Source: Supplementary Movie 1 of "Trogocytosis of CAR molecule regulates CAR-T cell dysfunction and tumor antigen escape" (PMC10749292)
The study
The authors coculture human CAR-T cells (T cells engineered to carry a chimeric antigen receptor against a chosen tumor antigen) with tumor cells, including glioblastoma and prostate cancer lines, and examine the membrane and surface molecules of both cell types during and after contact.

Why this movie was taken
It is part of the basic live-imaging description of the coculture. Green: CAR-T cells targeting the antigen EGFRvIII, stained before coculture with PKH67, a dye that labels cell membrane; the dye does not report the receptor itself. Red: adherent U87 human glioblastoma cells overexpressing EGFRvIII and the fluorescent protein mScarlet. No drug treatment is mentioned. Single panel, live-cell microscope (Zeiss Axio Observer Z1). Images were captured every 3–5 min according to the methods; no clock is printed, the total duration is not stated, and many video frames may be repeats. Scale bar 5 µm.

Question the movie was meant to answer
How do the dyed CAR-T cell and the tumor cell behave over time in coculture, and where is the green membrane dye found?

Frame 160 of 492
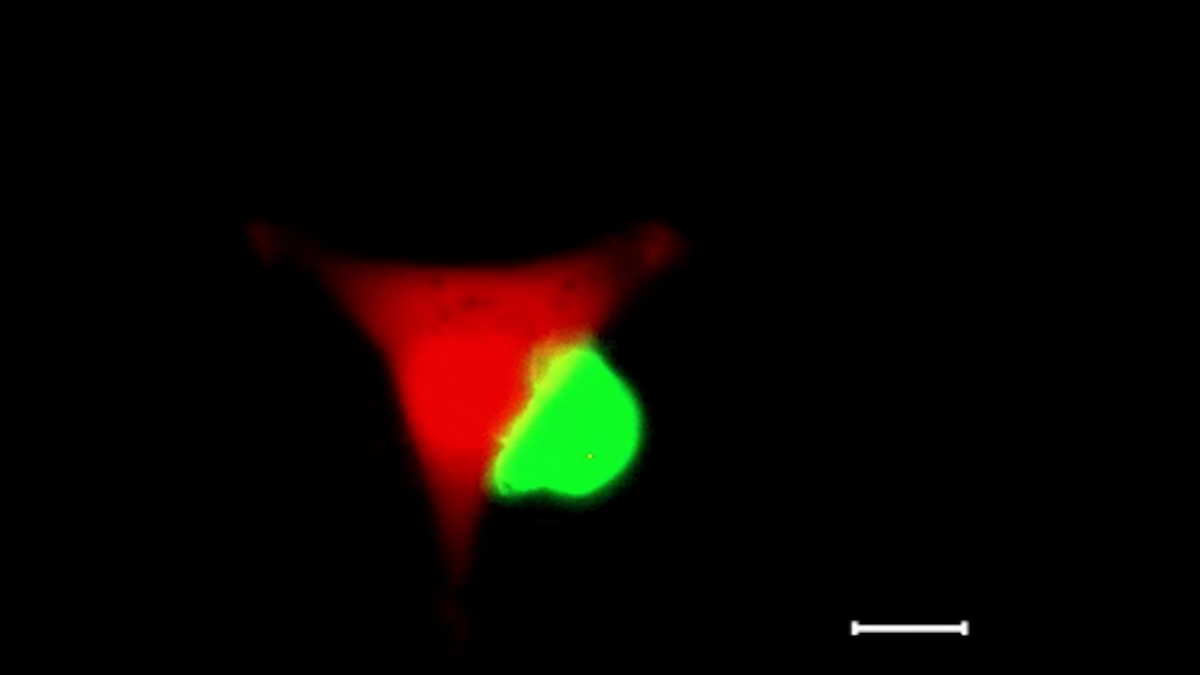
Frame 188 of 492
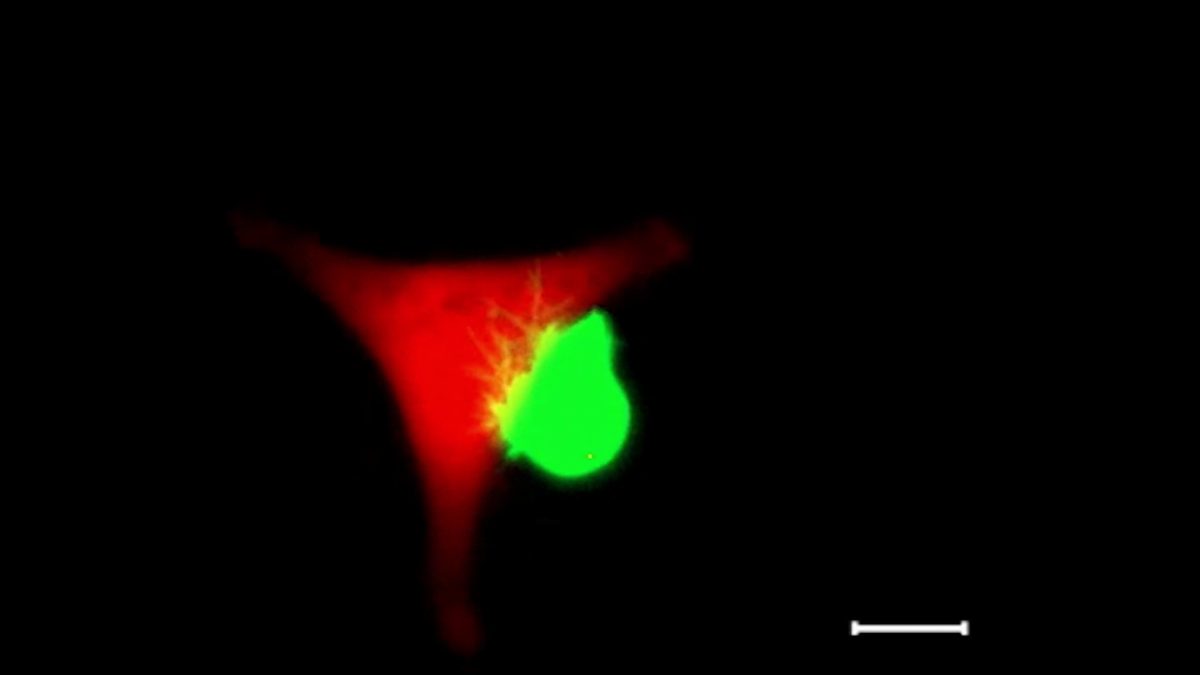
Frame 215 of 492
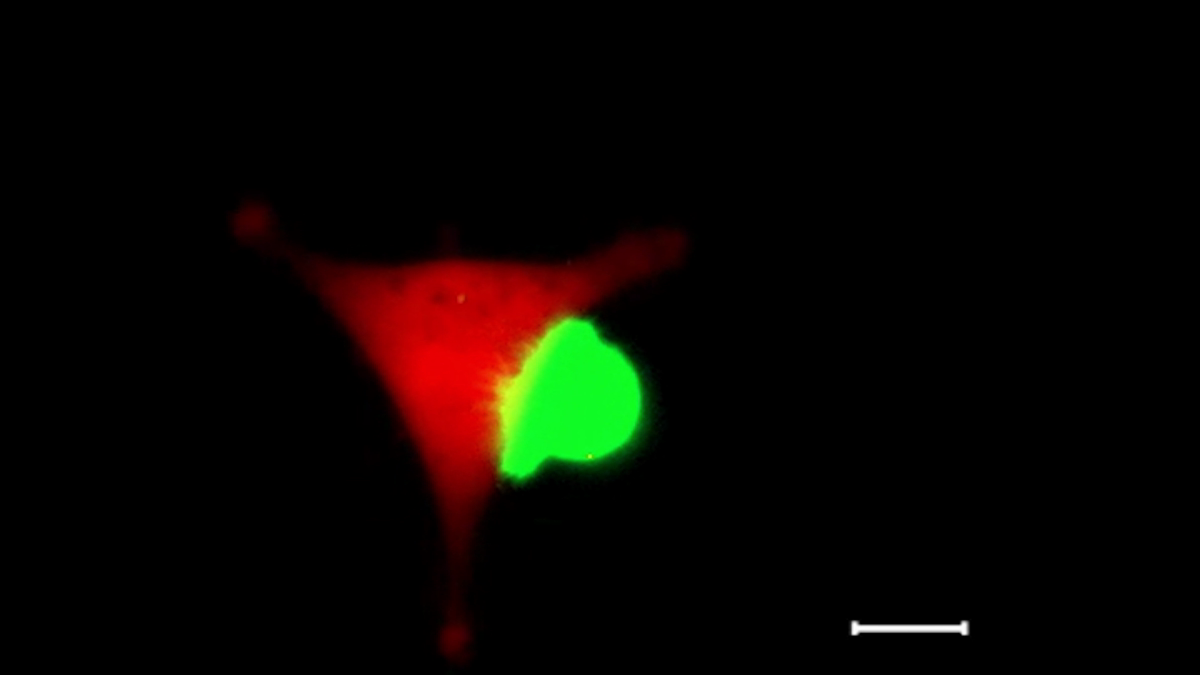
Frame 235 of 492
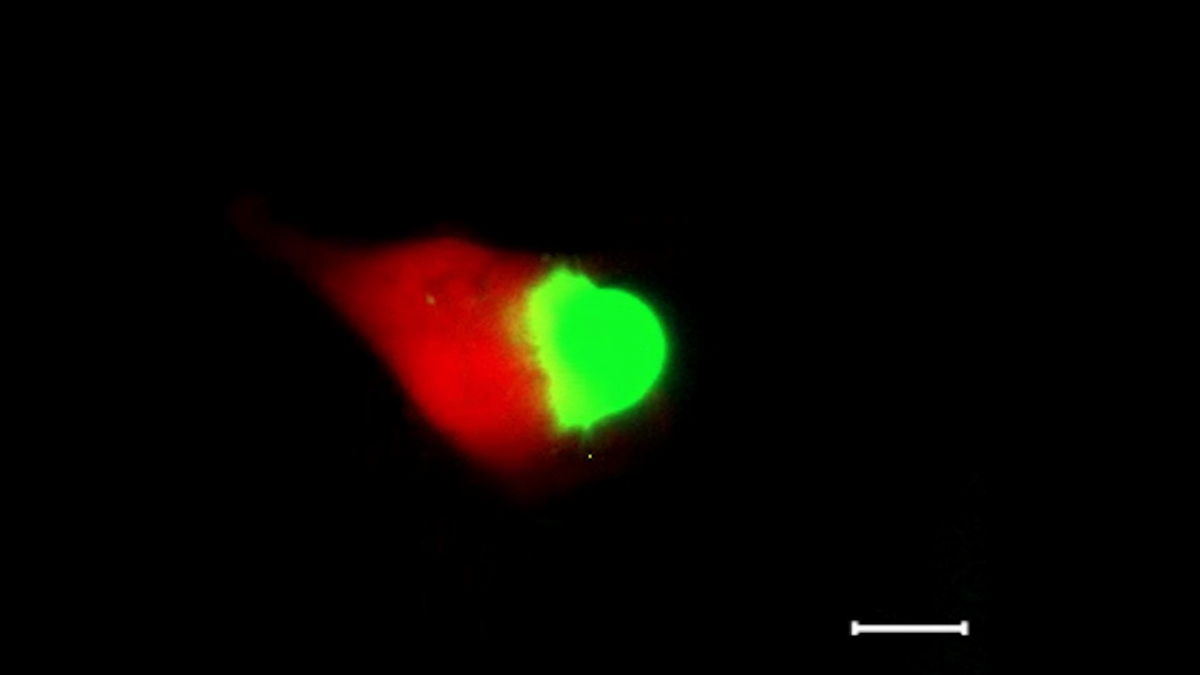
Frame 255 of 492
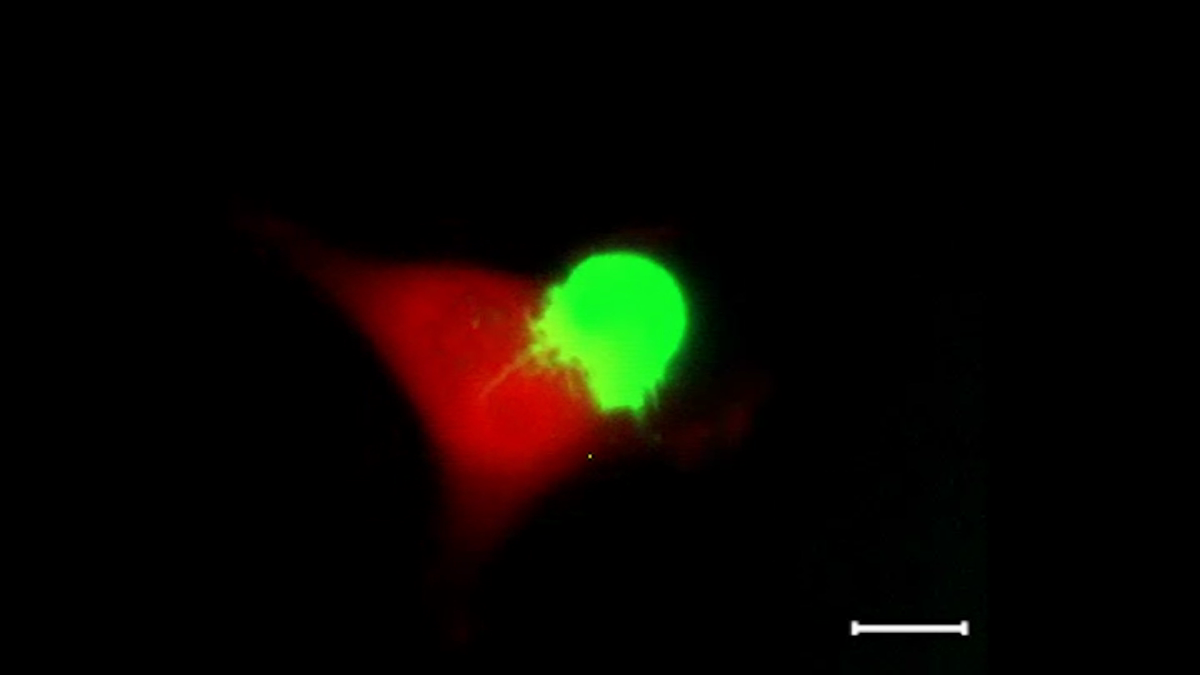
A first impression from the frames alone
Filament fan appears, collapses and leaves a persistent mobile PKH67 dot over the target. Seen: an isolated dot stands off the contact edge at 182. By 188-196 a fan with branched, star-like filaments covers nearly the same place. By 210 the fan is gone and a discrete dot remains, and it moves on independently to the end. Known: T-cell microvilli and filopodia can shed particles onto antigen-bearing surfaces. Inference: transfer here runs from CAR-T to tumor, opposite to the more often described capture of tumor antigen by CAR-T cells, and occurs by tip breakage. The dot may mark an anchored tip that existed before the fan became visible. PKH67 does not show whether CAR moved with it.

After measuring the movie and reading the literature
Dye dot left on tumor before filament fan
In one CAR-T and tumor cell pair, a small speck of the CAR-T cell's membrane dye separated from the contact edge one image before a spray of filaments appeared, so the collapse of that spray is not shown to have made the speck.

The proposal that fan collapse made the dot cannot be proved or fully excluded from this movie: the dot is lost inside the fan image, images are 3-5 min apart, and there is no antigen-negative control. What can be measured speaks against it. All counts come from one CAR-T and tumor cell pair.

The movie holds about 55 real images, and the fan at 188-200 is one of them. The dot is absent at 165-170, a bright tip on the contact edge at 171-181, and free at 182-187, about 1.2 µm from the T-cell mask. Only then does the fan appear. Afterwards a dot of similar brightness is present in 5 of 5 images through 241, 2.4-4.2 µm away. No path above 0-1 grey levels joins dot to cell in 4 of 4 images tested, and 0 of 19 images before 182 show a dot on the tumor. A tether dimmer than the clipped black level stays possible.

The best explanation is that a short protrusion tip or edge fragment separated before the fan (about 60%). A second separation, at 291-325, also begins as a bright edge point that necks and parts while the visible filaments lie elsewhere. Thus 2 of 2 separations followed did not start from a collapsing fan. After frame 170, 1 of 5 intervals with large filament loss had a new dot, and that was the dot in question, against 8 of 33 other intervals (Spearman 0.09, p = 0.58). This census is small and includes linking errors.

Results against my reading: the linker called the post-fan dot new; a fuzzy possible fan remnant sits at 201-206, though it does not persist; and the dot's movement relative to the tumor also fits debris. Tracking after 242 is insecure, so persistence to the end is not claimed.

In S2, where the CAR is red, one dot appears beside the cell and later lies at a filament tip: partial support for a dot-filament association, not for breakage. S3 has no time axis.

Seen: the dot, the fan and their order. Untested: CAR content, surface or interior position, antigen dependence and the mechanism of detachment. Membrane transfer to the tumor is what the source paper published this movie to show, with puncta in Fig. 1b, and Fig. 4 shows less transfer with cytochalasin. Particles left from T-cell microvilli are known (PMC6128830). Only the order of dot and fan, seen once, is left over.

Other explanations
1. Tip breakage on fan collapse (first reader), about 0.12. For: the dot is unresolved in the fan image; the detector with a 45 px link calls the 201-206 dot new; a fuzzy blob remains nearby. Against: a dot of similar brightness was free one image earlier. In a census after frame 170, 1 of 5 intervals with a large loss of filament area (over 200 px) had a new dot, and that one is the dot in question; 8 of 33 other intervals had one. Filament change and new dots were uncorrelated (Spearman 0.09, p = 0.58). The census is weak: one pair, and several 'new' dots are probably linking jumps.
2. Still tethered by a dim filament, about 0.12. For: clipped blacks; filaments cover that place one image later. Against: no joining path above 0-1 grey levels in 4 of 4 images, and the dot moves away from the T-cell centre.
3. Drifting dyed debris that settled, about 0.10. For: free green objects cross the field later (from about 266, clear at 302-336 and 428-462); the dot moves more than tumor texture. Against: none seen at 165-187, and the dot starts on the contact edge.
4. Autofluorescence, bleed-through, hot pixel or compression, about 0.05. Against: 0 of 19 earlier images show a dot; the dot moves.

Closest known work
Nearest: PMC10749292 (source, opened). Same movie, dye, direction and conclusion that CAR-T membrane is left on the tumor; differs in not describing filaments or their order.
Nearest mechanism: PMC6128830 (opened in passages). Antigen-specific T cells deposit TCR-rich microvilli particles on antigen-presenting cells; live imaging shows bridges during T-cell movement and large particles from elongated microvillar tails. Same kind of event; differs in TCR, dendritic cells and a tagged microvillus protein.
PMC10205730 (opened in passages): T cells shed TCR-bearing microvilli; no CAR-tumor result in those passages.
PMC13187322 (opened in passages): CAR-T protrusions start signalling on HER2 cells; no deposition passage found.
Search abstracts only: PMC10585809 and PMC11257967, filopodial vesicles; PMC11473597, migrasomes.
Left as new: only the order dot-then-fan, in 1 event.

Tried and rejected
Repeats and blends: the observation survives, but the fan is a single image. Hot pixel: excluded. Display scaling: background is clipped to 0 early and is about 1-4 at many later images, so rising dot counts (mean 0, 1.0 and 3.9 per image by third) are not read as a transfer rate. Detector: 0 of 19 images before 182, while it finds the visible dots later; it misses the dot while joined (171-181) and in the fan (188-200). Filament census: no link between filament loss and new dots, 1 of 5 against 8 of 33 intervals, but underpowered and with linking errors, so it does not prove independence. Red template matching: 0.39-0.61 at several steps, used only roughly. Tracking to the end: rejected after 242 and 302. A check failed for memory; a check could not show the supplement's figures.

